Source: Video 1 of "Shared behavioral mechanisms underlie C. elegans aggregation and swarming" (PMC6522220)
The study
The authors film groups of C. elegans on bacterial food, comparing npr-1(ad609) loss-of-function mutants (neuropeptide receptor 1) with the laboratory strain N2, and use tracking and agent-based simulations to look for individual behavioural rules behind group behaviour.

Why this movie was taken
It is the high-number, long-duration recording of npr-1 mutants (strain DA609) only. Several hundred synchronised young adults were put on a seeded 90 mm NGM agar plate and filmed in bright field with a Dino-Lite camera at 20°C. There is one panel, with no fluorescent marker. Adult worms are about 1 mm long. In the matching still figure (Figure 1A), the area with bacterial food is to the right and the area without food to the left. Recordings of this type lasted ten hours; the video plays at 300x normal speed. The frame interval, whether the full recording is shown, and a scale bar are not given; many frames appear to be duplicates.

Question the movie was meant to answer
How are npr-1 worms distributed over the food, and does this change over hours?

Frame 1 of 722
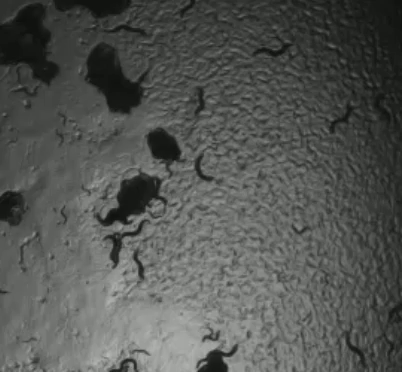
The system is a population of *C. elegans* adults sharing a bacterial lawn. Each worm crawls by undulating and feeds by pumping bacteria through its pharynx, while its sensory neurons report food, oxygen and other worms. In other work, NPR-1 signalling damps the circuit of the RMG hub neuron, which gap junctions connect to the oxygen-sensing URX, the pheromone-sensing ASK and the nociceptive ASH and ADL (PMC4440410). Without it, worms avoid ambient oxygen, move fast on food and gather in groups, whereas N2 worms mostly feed alone. This recording asks where npr-1 mutants gather on the lawn, and whether that pattern shifts as they eat the bacteria.

The mutants are already strongly aggregated. Many worms are packed into several dense clumps, opaque because stacked bodies block the light, with heads or tails protruding from their margins. Most clumps lie along or behind the border between a smoother surface and a rough-textured one, which is probably the remaining lawn given the matching still. Only scattered single adults occupy the textured area, so the worms are not spreading evenly over the available food. Thin, smaller worm-like shapes on the smooth side may be larvae or tracks. One frame cannot show whether the clumps are stationary, travelling or exchanging members.

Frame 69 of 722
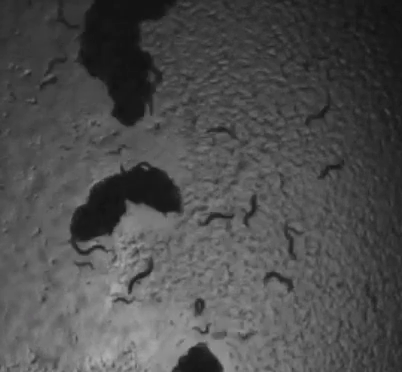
The mutants are coalescing into fewer, larger aggregates, which graze the lawn margin as they move. The upper clumps join first and become one broad mass. The clump stranded on bare agar crawls toward the middle group and pulls apart in loose strands: one part joins the middle group, while the knot left behind shrinks to a few worms and then dissolves. The two middle clumps fuse over the same period, and the result is a crescent facing the lawn. Aggregates are therefore mobile and exchange members, though single worms cannot be followed inside them. The lost knot suggests that a small group off food does not hold its worms for long.

Rough-textured surface has turned smooth in the crescent's hollow and between the middle and upper masses, where clumps had sat or passed. This supports reading the texture as bacteria and suggests that packed worms strip food locally. Depletion probably then biases movement toward remaining food, while worms that turn back at a cluster's edge would keep it together; low oxygen, contact or pheromones could all supply that cue. Solitary adults still cross the intact lawn, so cohesion is not absolute.

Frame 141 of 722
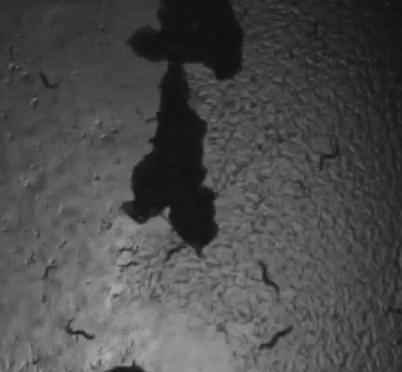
The mutants keep splitting and regrouping, but the net result is one long aggregate lying along the lawn border. The crescent thins and breaks at its middle, over bare agar, as if worms in each arm had followed food in different directions. Its lawn-side arm quickly joins worms advancing from the upper mass. That enlarged group then narrows to a neck and separates from the upper mass, before a bridge of worms reconnects them. The other arm, left mostly on cleared agar, shrinks, gains a thin worm bridge to the main body and is finally absorbed as a lobe.

The upper and central groups both end up farther onto the lawn, and smooth agar has spread where the lower group had been grazing. This strengthens the link between local depletion and aggregate movement. Splitting shows that the aggregate is not a fixed unit; rejoining probably reflects worms leaving and then turning back or re-entering at contact, though their individual paths are hidden. Single adults still roam both surfaces.

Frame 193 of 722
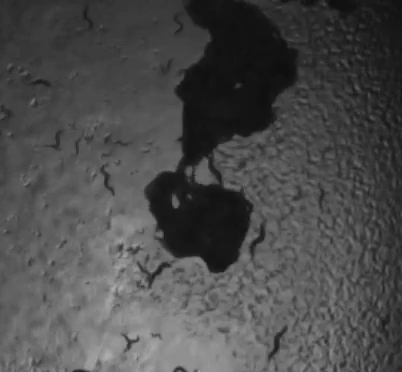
The long aggregate is dividing again into two feeding masses, both advancing into the lawn. Its connecting column first narrows and kinks back over cleared agar, then snaps. Worms in the upper stump soon reach the lower group again, but this second bridge shortens and thins until only a few individual worms span the gap. Most bridge worms have probably moved into one mass or the other, though their paths are hidden.

The upper mass draws in the lobe it had on bare agar while its front pushes over textured lawn. The lower group rounds up and also shifts lawnward, and the hollow beside the kinked column is left smooth. Loss from the depleted side plus gain at the fed side would move an aggregate without any leader; faster crawling off food could contribute, but speeds cannot be read here. Holes open and close within the masses, so packing stays fluid rather than fixed by lasting attachment.

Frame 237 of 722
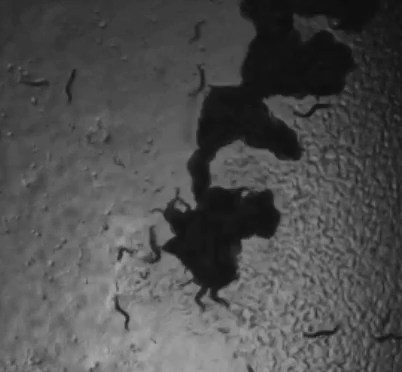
The split completes but does not last: the two masses separate fully, then the upper one rejoins the lower through a new column of worms. The old bridge briefly thickens, thins to a few individuals and clears. Later, the upper mass's trailing end, on cleared agar, narrows into a finger that reaches toward the lower group, and a thick column soon fills the gap. Worms leaving the depleted tail probably met the neighbouring group and stayed, so contact or local oxygen may stop them dispersing; chance encounter could also suffice.

Both masses meanwhile push lobes into the lawn and withdraw from bare agar, and the upper one joins another aggregate farther along the border. Lobes advancing unevenly suggest that worms respond to food locally rather than moving as a unit. A smooth patch exposed where the lower group's edge had just sat further supports rapid local stripping. Worms protrude from its ragged trailing side, but whether they are leaving or entering is unclear.

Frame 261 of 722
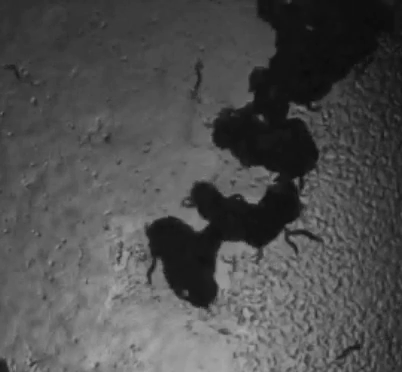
The aggregate is remodelling its connections: its link over cleared agar fails while a new one forms at the food edge. The column thins and snaps, leaving a small knot of worms on bare agar that soon loosens into individuals; some trail back to the upper mass, and the gap then largely clears. Small groups off food probably lack enough neighbours, or enough food, to hold worms, which would turn the bridge into a source of recruits or strays. Meanwhile the lawnward lobes of both masses converge, first spanned by two individual worms and then by a dense contact.

The lower group begins splitting in the opposite sense. A hole inside it widens and opens toward the depleted side, leaving two lobes on a narrow neck. Smooth agar lies in the angle between them, where packed worms had just been, so local stripping may be steering the lobes apart. One follows the lawn edge; the other extends along patchier, partly grazed ground, so movement is not uniformly lawnward.

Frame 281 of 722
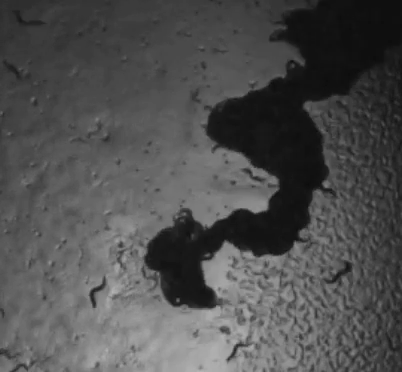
The mutants are consolidating along the food edge into one continuous, bent band. The new contact between the two masses thickens into a broad column and holds, whereas a loose chain of worms that briefly spans the bare agar behind it breaks up. The lower group's rear lobe on bare agar also shrinks back into the band. Links thus last longer here beside food than off it, probably because worms at the edge have both bacteria and neighbours to hold them; continued recruitment from either mass could do the same.

The split of the lower group stalls: its neck thickens as the rear lobe draws in, then narrows again without breaking. The lobe beyond it slims and then rounds up, its tip staying on the patchy food while loops of worms protrude behind. Several adults appear in the grazed angle and on the adjoining lawn, and most are later gone from there, so the band probably exchanges members with its surroundings. Retreat from bare agar is not uniform, since the upper mass swells back over it.

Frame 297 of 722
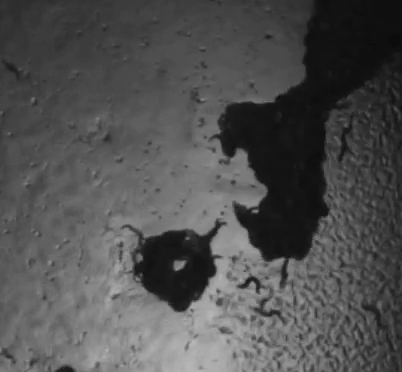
The split that had stalled now completes, so the continuous band did not last: the neck over grazed agar thins and snaps, and both stumps draw back into their own groups. The column beside the lawn instead broadens and the main aggregate straightens along the food edge. This fits links being more durable where worms have food and neighbours, although worms pulling back from the broken neck could also thicken the column.

The detached group stays compact and hardly moves while its outline rounds up, so its members are enough to hold together without the main mass. A hole opens within it, showing smooth agar where worms had been packed, as expected if they have stripped the food beneath them. Worms later protrude from several sides, probably testing the margin and turning back, but entry and exit cannot be distinguished. Single adults occupy the adjoining lawn and patchy gap, yet no bridge has re-formed.

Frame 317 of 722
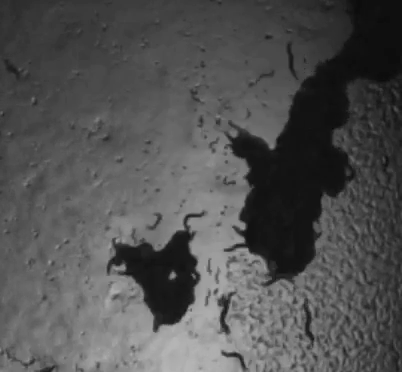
The two groups now behave differently: the main aggregate keeps moving onto food, while the detached group remodels almost in place. The main body withdraws from bare agar behind it, where a looped rear lobe of the upper mass opens and is drawn in, and pushes rounded lobes into the lawn. A side lobe still on bare agar dwindles to a stub with worms at its tip. This again fits loss at the depleted rear and retention at the fed front.

The detached group changes from round to three-lobed, and its internal hole closes and reopens, so its worms keep moving although the group barely travels. It sits on mostly smooth agar, so neighbours alone may hold worms for a while, though a thin residue of bacteria could remain. A spur from the main body reaches toward it but retracts, and a single worm briefly spans the gap without recruiting a column. More lone adults then appear around it, perhaps early leakage.

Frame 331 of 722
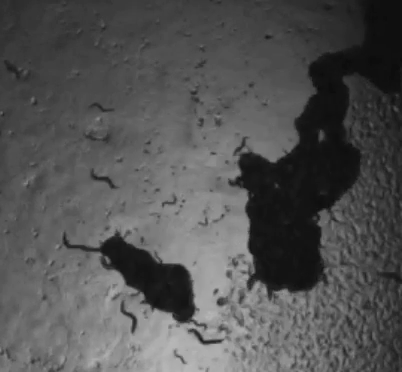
The detached group pulls itself into a compact, elongated body without leaving its grazed ground. Its lobe nearest the main aggregate loosens into open loops of individual worms and is soon gone, while the internal hole closes. Those worms either crawled back into the group or left; it looks slightly smaller and lone worms surround it, so some leakage is likely, but stacking hides the count. Cohesion among neighbours still outlasts the obvious food here.

The main aggregate pushes a side lobe farther onto the lawn, but its column to the upper mass narrows to a kinked neck and opens a hole. This neck lies beside food, which weakens my idea that food-edge links are durable; worms drawn toward fresh lawn at either end could be draining it. The stub on bare agar also thickens again, so rear loss is not one-way. Between the groups, the textured patch becomes more broken where lone adults cross, so solitary grazing may contribute to depletion.

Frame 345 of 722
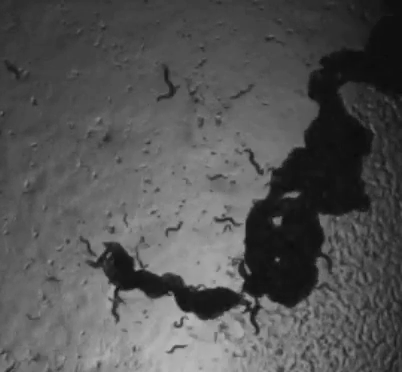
The detached group ends its isolation by stretching, not by travelling as a block. Its near end narrows and extends over the patchy food toward the main aggregate, while its far end stays almost in place, thins and frays into loose worms. Individual adults occupy the closing gap first, and by the end a few of them link the two groups. Worms are probably leaving the spent end and collecting where bacteria and neighbours remain. Food alone could explain this heading, since the leftover patch lies in the same direction; that patch is now mostly covered or smoothed.

The main aggregate's neck beside the lawn has thickened and its hole has closed, so the draining I suggested did not sever it. The stub on bare agar loosens into individuals and is largely gone, consistent with rear loss. Holes then open across the lower mass, including a slit near its junction with the lawnward lobe, perhaps an early sign of another split.

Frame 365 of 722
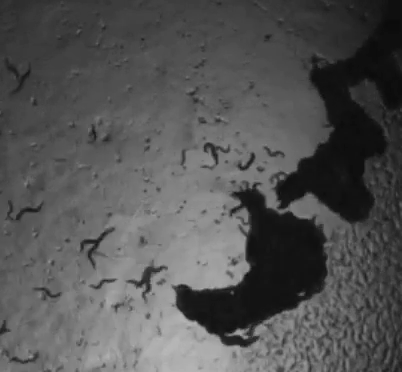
The lower mass swaps partners: it absorbs most of the detached group while breaking from the upper aggregate. The few linking worms quickly become a thick bridge, but the trailing tail then snaps, stranding a knot of worms on cleared agar. That knot opens into a crescent, shrinks and ends as a few loosely touching adults, with more singles roaming nearby. The larger detached group held together far longer on similar ground, so neighbours probably retain worms only while there are enough of them; longer food deprivation could also explain the loss.

The slit near the lawnward lobe did herald a split, widening until the two masses parted. Smooth agar in the gap fits local stripping of food. The separation is short: lobes from both masses meet on the depleted side and briefly join, before this contact fails too and the lower lobe frays into protruding worms. Loose adults on bare agar become more numerous as it fails, so the broken link and the dissolving knot probably both shed worms. The absorbed tail shortens and thickens into an arm, still mostly off the dense lawn, so gathering worms in does not by itself put them on food.

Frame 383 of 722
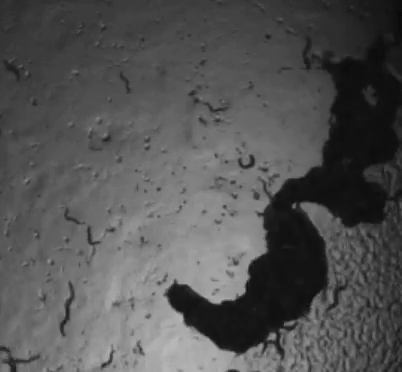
The two masses have rejoined, but through a link that is repeatedly lost and remade. Lobes meet on the depleted side, enclosing a pocket of smooth agar as a thin second contact forms beside the lawn. The rear contact then frays into individual worms while the lawnward one briefly holds the groups together. Finally the rear link returns as a thick column and the lawnward contact opens. Food beside a link therefore does not by itself make it last; many neighbouring worms meeting at both ends probably matter as much.

The upper mass withdraws from cleared agar, pushes its lobe farther onto the lawn and fills most of an internal opening, again consistent with rear loss and front retention. The lower mass slims into a crescent, perhaps as worms enter the column, yet its arm remains on depleted ground. The stranded knot has dissolved completely, with singles still roaming nearby, which supports the idea that tiny groups off food do not hold their members.

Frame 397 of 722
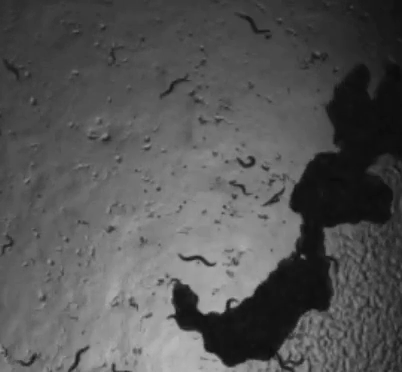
The two masses stay joined, but the worms shift their link from cleared agar to the food edge. The rear column loosens into a ring around smooth agar while a second strand forms on its lawnward side. The ring's outer arc then disappears, leaving the inner strand to thicken into a straight column. Worms probably leave the spent side and collect where food and neighbours meet, so the bridge moves by changing members, although sideways crawling by the whole column could look the same. This column then narrows and opens a small hole at its base, so it may not last either.

The lower mass vacates its shoulder on bare agar, again consistent with rear loss. Its arm, still off the dense lawn, shortens and develops a waist, with adults protruding or lying nearby; whether they leave or enter is unclear. The upper mass closes its internal hole, but a cleft later opens at its far end, so packing remains fluid.

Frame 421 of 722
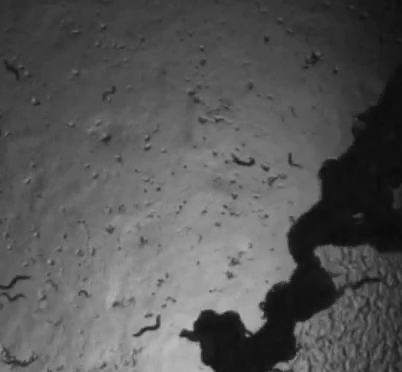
The mutants tighten into one band along the food edge, clearing most of their last arm from bare agar. The arm frays first, with adults strung loosely between its tip and the main mass, and is then gone. Most of its worms probably rejoined their neighbours, since few singles appear nearby. The column I doubted closes its basal hole, thickens and holds, though its upper junction ends as a narrow waist.

The upper mass withdraws from cleared agar and spreads farther over textured lawn, while the lower one shifts along the border and partly out of view. Midway, worms bristle along the depleted side of both masses, but that edge is mostly compact again by the end. This fits worms leaving the margin and turning back, or stragglers following a departing rear; the two cannot be separated. Smooth agar where the column meets the lawn again suggests local stripping. The lower mass now pinches into two lobes, one still bulging over bare agar.

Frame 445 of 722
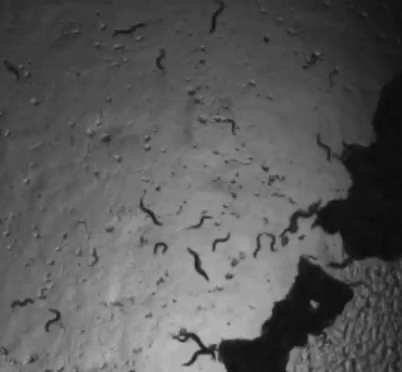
The column that had held the two masses together fails once the food beside it is stripped. Textured lawn in the angle along its flank turns smooth while a few adults crawl there. The column then thins and snaps over this depleted ground, leaving at most one or two worms spanning the gap near the lawn. Its durability was therefore temporary, probably because worms stay in a link only while food or enough neighbours hold them.

The upper stump does not withdraw intact: it frays into a loose chain, and many more single adults now crawl on bare agar than before. Most are near the stump, so it probably shed them, although the lower group's fraying tip could supply some. This is stronger evidence that a depleted edge leaks worms rather than simply being drawn in. Meanwhile the lower lobe on bare agar shrinks to a few protruding worms, and the upper mass retreats lawnward, again consistent with rear loss. A hole also opens in the lower mass, exposing smooth agar.

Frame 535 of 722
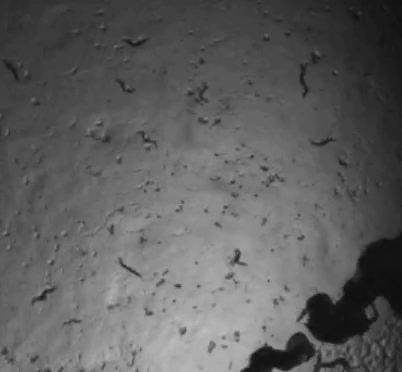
The aggregate sweeps onward with the receding food edge: its two masses rejoin, graze as one band, then break apart again. The lower group swells toward its neighbour, touches it beside the lawn and quickly fuses with it. The band then slims and shifts lawnward, leaving the upper mass's former ground as bare agar while texture persists only ahead of it. This is the clearest evidence yet that the population travels as it strips bacteria, probably through rear loss and front retention, though part of the upper mass has simply moved out of view.

Most adults shed near the stump are gone from bare agar within a few frames, before the masses fuse. They probably crawled back into one mass or the other, so that leakage was largely temporary. Later, a lobe on bare agar also frays into loose worms and disappears. The band next snaps over smooth agar, leaving a blunt end with looped worms; the two ends then extend until only a narrow gap remains. Scattered singles still move over depleted ground without forming a new cluster. Not every lone adult keeps roaming: one crawls in far behind the swarm, stops there and holds its place, so some worms cease travelling once they are off food.

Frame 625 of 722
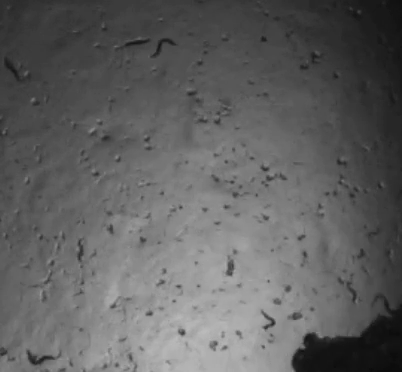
The mutants have now stripped the visible part of the lawn, and their aggregate is following the remaining food out of view. The lower group goes first: it withdraws past the field edge without visibly crossing the narrow gap to its neighbour. The remaining band then divides. The last textured patch beside it turns smooth as it arches around the patch and single worms cross the hollow, and the arch snaps over the grazed ground. Its two parts soon reconnect on their far side, where any remaining bacteria would lie, and a thin strand briefly closes the arch again before it fails. This leaves a U-shaped group with both arms over bare agar.

Those arms do not last. The free arm's tip frays into loops of adults and more singles appear nearby, then both arms are drawn in and the visible group becomes compact. This repeats the loss at spent edges, though some worms clearly leak out first.

Lone adults on the cleared agar do not found a new cluster. One lies coiled at a single spot for about 30 frames; when others reach it they tangle briefly, and all have gone within a few frames. Depletion has thus moved the main aggregate rather than dispersed it, at least so far. Remaining food and total group size cannot be judged beyond the field.

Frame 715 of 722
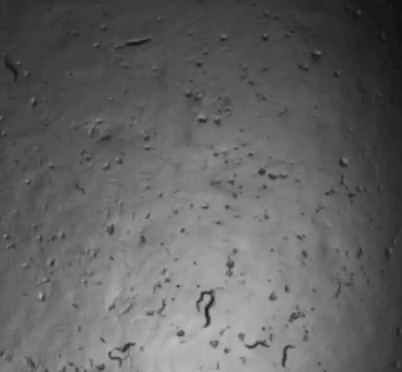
The main aggregate finishes leaving the stripped ground: its visible edge recedes steadily, shrinks to a remnant with a few worms projecting, and is then gone. Too few single adults appear to account for that mass, so most worms probably moved on together toward food beyond the field. Dispersal out of view cannot be excluded.

Most of the few adults left crawl widely over bare agar and change position between frames. They do meet, in twos or threes, several times, and each contact is gone within a few frames without recruiting more worms into a cluster. Contact alone therefore seems too weak to start an aggregate here, probably because neighbours are few and food is exhausted, as when small knots dissolved earlier.

Not all the remaining worms roam. A smaller, thinner worm, with roughly 0.6 of a neighbour's projected area, lingers in one small region, perhaps a younger animal, while adults reach it and leave again. Two adult-sized worms far from the departing mass hold their places throughout. Both had crawled there earlier, so they are worms that stopped rather than debris; they may be quiescent, exhausted or dead.

Over the recording, the mutants therefore fed as a travelling, reshaping swarm rather than spreading across the lawn.

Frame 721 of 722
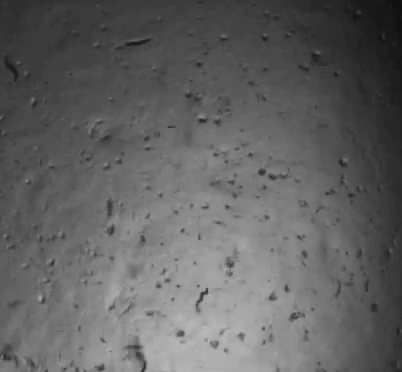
The last visible worms part again, and no aggregate forms on the stripped agar. Both touching pairs from the previous note are gone by the next frames. Where the larger pair had met, the small worm that was already lingering there remains and its adult visitor has left; the other nearby adults also leave their positions. These meetings were therefore brief, which supports the idea that contact between two worms is too weak to hold them here without food or more neighbours. Oxygen may contribute: in other work npr-1 mutants avoid ambient levels, and a pair would presumably lower oxygen around itself far less than a packed clump.

The small worm stays near that spot with only a slight change of posture, so it is probably dwelling rather than travelling, but image compression now smears moving worms too much to judge speed or count them. The two motionless bodies remain unchanged. The main aggregate does not return, so its fate beyond the field stays unknown.

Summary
No clock is shown, so times are frame numbers; if an adult is about 1 mm long, the field is roughly 9 mm across. *C. elegans* adults crawl and feed on a bacterial lawn. Without NPR-1, known from other work to damp the oxygen- and pheromone-linked RMG circuit (PMC4440410), they gather and feed in packed groups. Clumps along the lawn border (frame 1) coalesced by frame 69 and formed one long aggregate by frame 141. The visible aggregate area roughly tripled by frames 261–297, probably mainly because more of the swarm came in across the field edge. The aggregate split and rejoined repeatedly: connections snapped and re-formed (frames 193–261), a group detached by frame 297, and most of it was reabsorbed by frame 365. Throughout, textured lawn turned smooth where worms had packed, rear lobes on bare agar usually shrank or frayed, and new lobes advanced onto food. When a column snapped over stripped ground, lone worms on bare agar about doubled (frames 443–445), but most were gone a few frames later. Net loss at the depleted rear and retention at the fed front would move the aggregate without a leader, although individual paths were hidden. The main mass swept across the field between frames 421 and 625, part of it passing out of view by about frame 545, and had left by frame 715. Roaming singles, a small lingering worm and two motionless bodies remained on stripped agar.

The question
The movie answers this partly, but well for the visible area. The npr-1 worms were not spread evenly: most visible adults were in dense aggregates at or near the food border, with few alone on intact lawn (frames 1, 261, 345). By projected area, aggregates held roughly seven-tenths of the visible worms at frame 1 and over nine-tenths at frame 261; stacking makes these underestimates. The distribution changed as clumps merged and the resulting aggregate followed the receding food edge (frames 421–625), finally leaving bare agar (frames 715–721). They therefore fed as a travelling, reshaping swarm. The movie cannot show whether the swarm persisted out of view, how many worms it held, or its speed. Without N2 here, it cannot attribute the behaviour to npr-1; in other work even N2 worms swarm across a lawn when thousands are crowded together (PMC7202895). The authors' swarming simulation (Video 7) also strips a patch, breaks up and regathers on food, so rules followed by single worms could produce this pattern, but neither movie identifies the cue.

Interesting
1. Cohesion off food may need a minimum group size. A detached group kept a steady area on mostly grazed ground (frames 297–321) before shrinking and rejoining, but small knots dissolved (frames 47–63 and 351–365) and contacts of two to four adults on stripped agar parted within a few frames (615–623, 637, 681, 715). Confidence is moderate, because hunger and residual food also differed. Test: place groups of known size on bare agar, controlling oxygen and starvation time.

2. Some lone worms stop on bare agar. One adult held its place from about frame 345 to 441, changing posture, then left; two others crawled in at about frames 257 and 457 and stayed to the end. In other work npr-1 mutants show much less quiescence than N2 (PMC4495980), so stopping is unexpected if these worms are healthy; they could be quiescent, exhausted or dying. Confidence is high for the stopping, low for the cause. Test: touch such worms or pulse oxygen and watch for movement.

3. Stationary dark specks become easier to see once the lawn is gone, but their number shows no steady rise on ground that has been cleared, so they were probably there when the swarm passed. Most look larger than single eggs, although blur may enlarge them; clumped eggs, bacterial residue or debris are all possible. Confidence is low. Test: image at higher magnification and watch for hatching.

4. Some adults stay alone on intact lawn while most aggregate (frames 1, 261). They could be scouts, worms between groups, or individuals less inclined to join. Confidence is high for their presence, low for the cause. Test: fluorescently mark a few worms and measure how long each stays alone or grouped, and whether individuals differ consistently.

